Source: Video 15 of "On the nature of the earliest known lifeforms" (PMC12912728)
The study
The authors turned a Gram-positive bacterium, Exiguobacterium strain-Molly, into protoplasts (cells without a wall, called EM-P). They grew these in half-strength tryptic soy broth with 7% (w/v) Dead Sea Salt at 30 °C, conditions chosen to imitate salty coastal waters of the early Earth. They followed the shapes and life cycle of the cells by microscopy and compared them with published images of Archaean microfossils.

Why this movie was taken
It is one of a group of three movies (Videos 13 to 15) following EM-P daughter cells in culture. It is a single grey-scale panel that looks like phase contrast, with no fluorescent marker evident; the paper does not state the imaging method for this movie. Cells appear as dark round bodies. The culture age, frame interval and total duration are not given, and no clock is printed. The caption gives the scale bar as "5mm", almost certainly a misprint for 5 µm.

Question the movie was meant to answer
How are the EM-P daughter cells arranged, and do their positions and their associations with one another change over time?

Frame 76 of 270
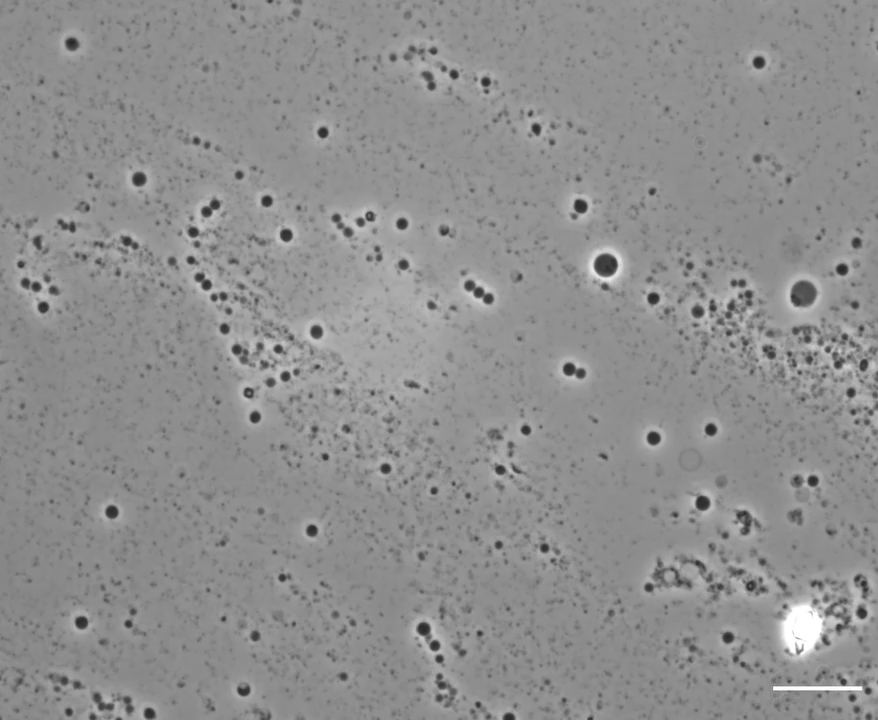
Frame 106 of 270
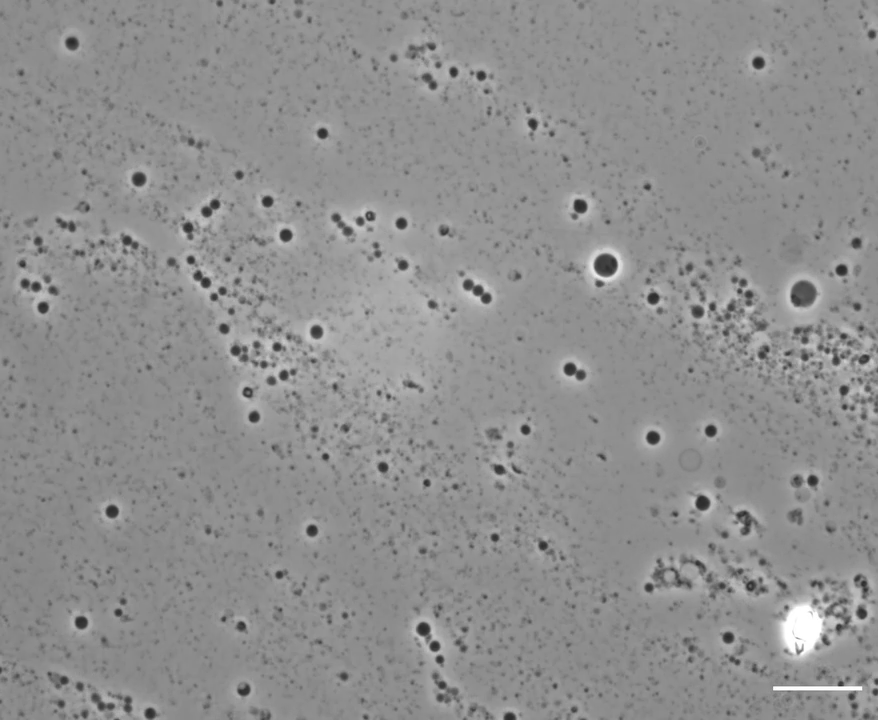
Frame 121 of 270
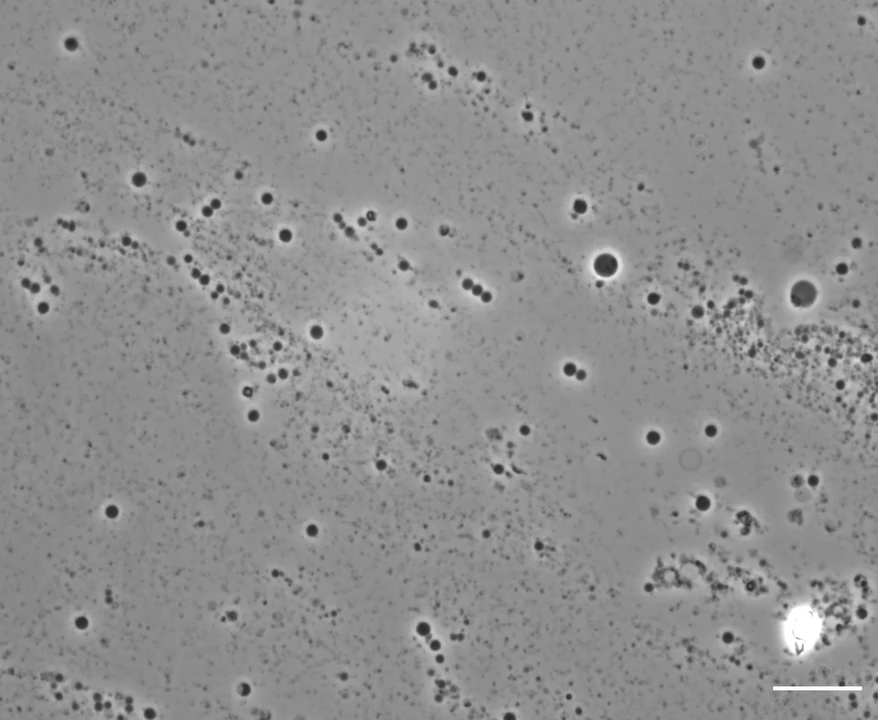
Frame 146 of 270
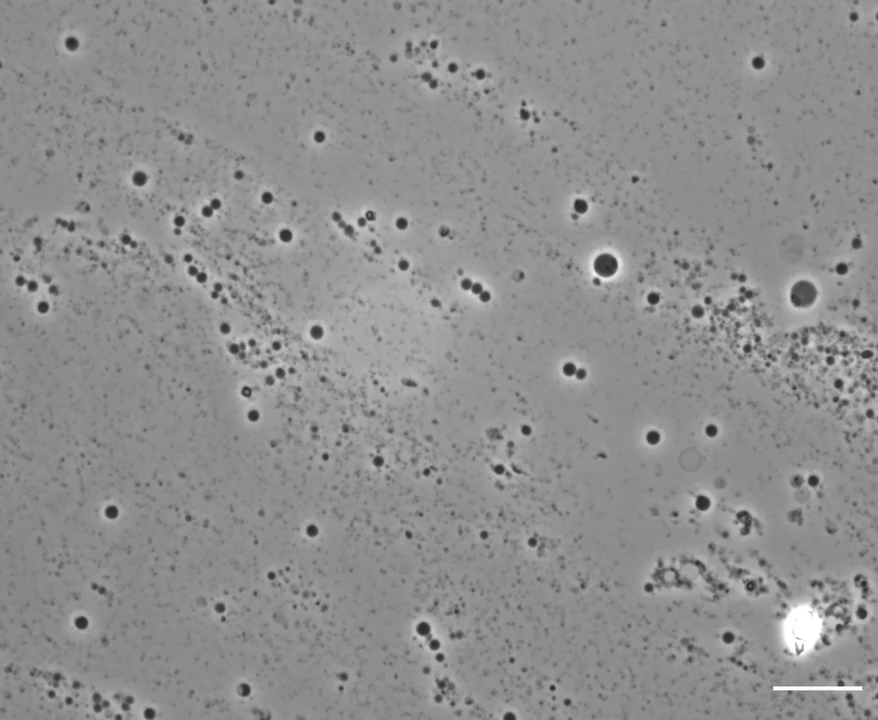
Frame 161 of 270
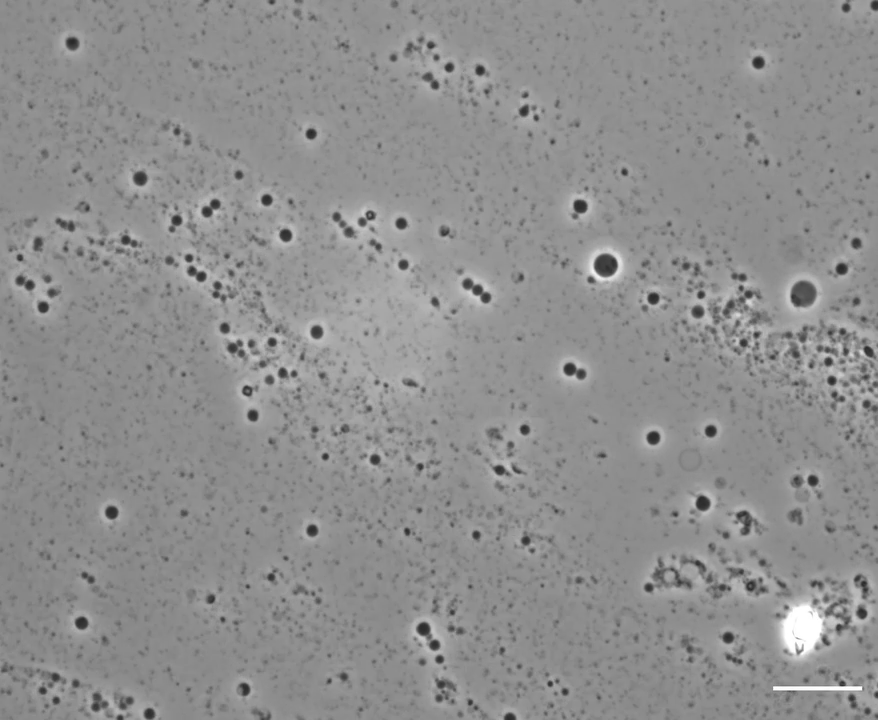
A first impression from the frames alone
A small companion circles from the trailing to the leading side of a travelling daughter without being lost. Seen: the companion lies below and behind the daughter around frame 91, directly below at about 144, to the side at about 221-241, and level with or ahead of it by 256-266. This is more than a quarter turn in one sense at nearly constant contact distance, while the daughter itself drifts about 2-3 µm (bar taken as 5 µm). The notes record parts of the turn. The whole track is stronger evidence, because both bodies are mobile and the small one does not leave even after reaching the down-flow side, unlike the body swept off the bright-rimmed sphere. Inference: a fluid membrane contact or short flexible tether would let the small body slide like a weathervane. Weak sticking, or hydrodynamic coupling to a slowly dragged daughter, could look similar.

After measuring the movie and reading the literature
The circling companion is really several passing neighbours
Around one drifting bacterial daughter cell, what looked like a single small body circling from back to front is at least four different small bodies; the main one never gets in front, and one faint body that does pass to the front shows no proof of being attached.

What cannot be shown comes first: without a membrane stain, a frame interval or a pair known to be joined, this movie cannot prove that the small bodies are unattached. It can show whether one companion made the journey described. It did not.

The daughter that leaves the upper curved row moves 2.9 um up and left between frames 76 and 266, while stationary bodies register to a fraction of a pixel. The file has only 54 different images.

Four small bodies near it account for the 'companion'. P, the darkest, begins at the lower right and is in front of the daughter in 0 of 51 automatically tracked images. It swings from 48 degrees below to 32 degrees above the rightward axis, returns, and is moving away at the end. S, below the daughter near frame 144, is stationary and is left behind. Q, in front at frames 256-266, had been ahead or above since frame 61. R, faint, really does go from flank to front between frames 91 and 251. Overlays show P, Q and R together, so they are different bodies.

Is P attached? Its separation runs from 0.55 to 1.67 um; 18 of 26 other co-drifting pairs hold as tight or tighter, and its relative displacement does not level off. Against my reading, P never goes beyond 1.67 um, appears to touch the daughter for a few images, and its displacement rises less than linearly. A step-correlation test was uninformative, because even the closest pairs scored low.

R is the harder case. It holds 0.68 +/- 0.11 um while turning about 105 degrees. Twelve of 19 comparison pairs are as steady in their best window of similar length, but only one of them also turns more than 90 degrees, so R is unusual. Yet its separation reaches 0.92 um, with visible gaps, it merges with P at frames 201-206, and it moved further than the daughter, as an overtaking body would.

Shared drift explains why neighbours linger: 44 of 46 mobile long tracks head into the same quadrant. That the drift is fluid flow is inference; weak sticking could add to it.

Four other movies gave no counterpart, but none had a trackable drifting swarm. The source's Figure 3 and six appendix figures are stills, and the passages read do not follow such pairs. The nearest paper opened describes tethers within strings, which are not seen here.

Conclusion: real passing bodies around one daughter, wrongly joined into one orbit. Interest is low.

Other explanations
1. Short tether or fluid contact between A and P: about 0.07. For: P never leaves 1.67 um, touches A around f191-206. Against: three-fold change in distance, no plateau, reversal of angle, growing gap at the end, no thread seen. Step correlation P-A 0.11 (permutation 95% range -0.19 to 0.21) is uninformative: the two tightest pairs score only 0.17-0.23.

2. Sliding contact of R on A: about 0.1. For: 0.68 +/- 0.11 um with about 105 deg of turn, matched in both respects by 1 of 19 comparison pairs. Against: A's equivalent radius is about 0.27 um and R's separation ranges 0.47-0.92 um, with clear visible gaps as at f171-176, so contact is not constant; R is faint, hand-linked through a merger and not followed after f251.

3. Weak stickiness or hydrodynamic slowing of close passage: about 0.3 as an added factor, compatible with the best reading; not quantifiable without a frame interval.

4. Local rotation of the flow: about 0.2 as an added factor. P, Q, R and S turn mainly anticlockwise for part of the movie; but in 29 long co-drifting pairs 15 net turns are anticlockwise, so there is no field-wide rotation.

5. Stage drift, splicing or repeated frames: rejected.

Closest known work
PMC10963365 (same group, Sci Rep 2024; opened, keyword passages) is nearest: strings of EM-P daughters joined by membrane tethers fragment into individuals, and filaments move constantly. Same: organism, daughters, motion, known tethers. Differs: the passages do not describe a small body passing round a drifting daughter. What is left as new: only the unproven passage of R.

PMC12912728 (source; opened, keyword passages): same movie; no pair tracking.

PMC3896385 (opened, keyword passages): colloid pairs near an interface move in a correlated way through the fluid and monolayer, without a link. Same principle; differs in synthetic uniform spheres.

PMC3368840 (search result only): intracellular vesicles as reproductive units in Listeria L-forms; no companion motion in the opening shown.

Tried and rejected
- Automatic linkers lost P at f76-86 and jumped from R to P or to another body. P at those images was taken from the detection list; R was linked by hand and checked on overlays.
- Step correlation dropped as uninformative.
- Stage drift and splicing excluded.
- Alternative daughter, at (491,93) at f1: it drifts up-left while the small body below it stays near (488,90) (by eye), so it does not fit the claim either.
- First image-difference threshold found one distinct image in Videos 14 and 16; rerun with a lower one.
- Searches for tethered daughters, colloid overtaking and mother-daughter vesicles gave no report of this motion.

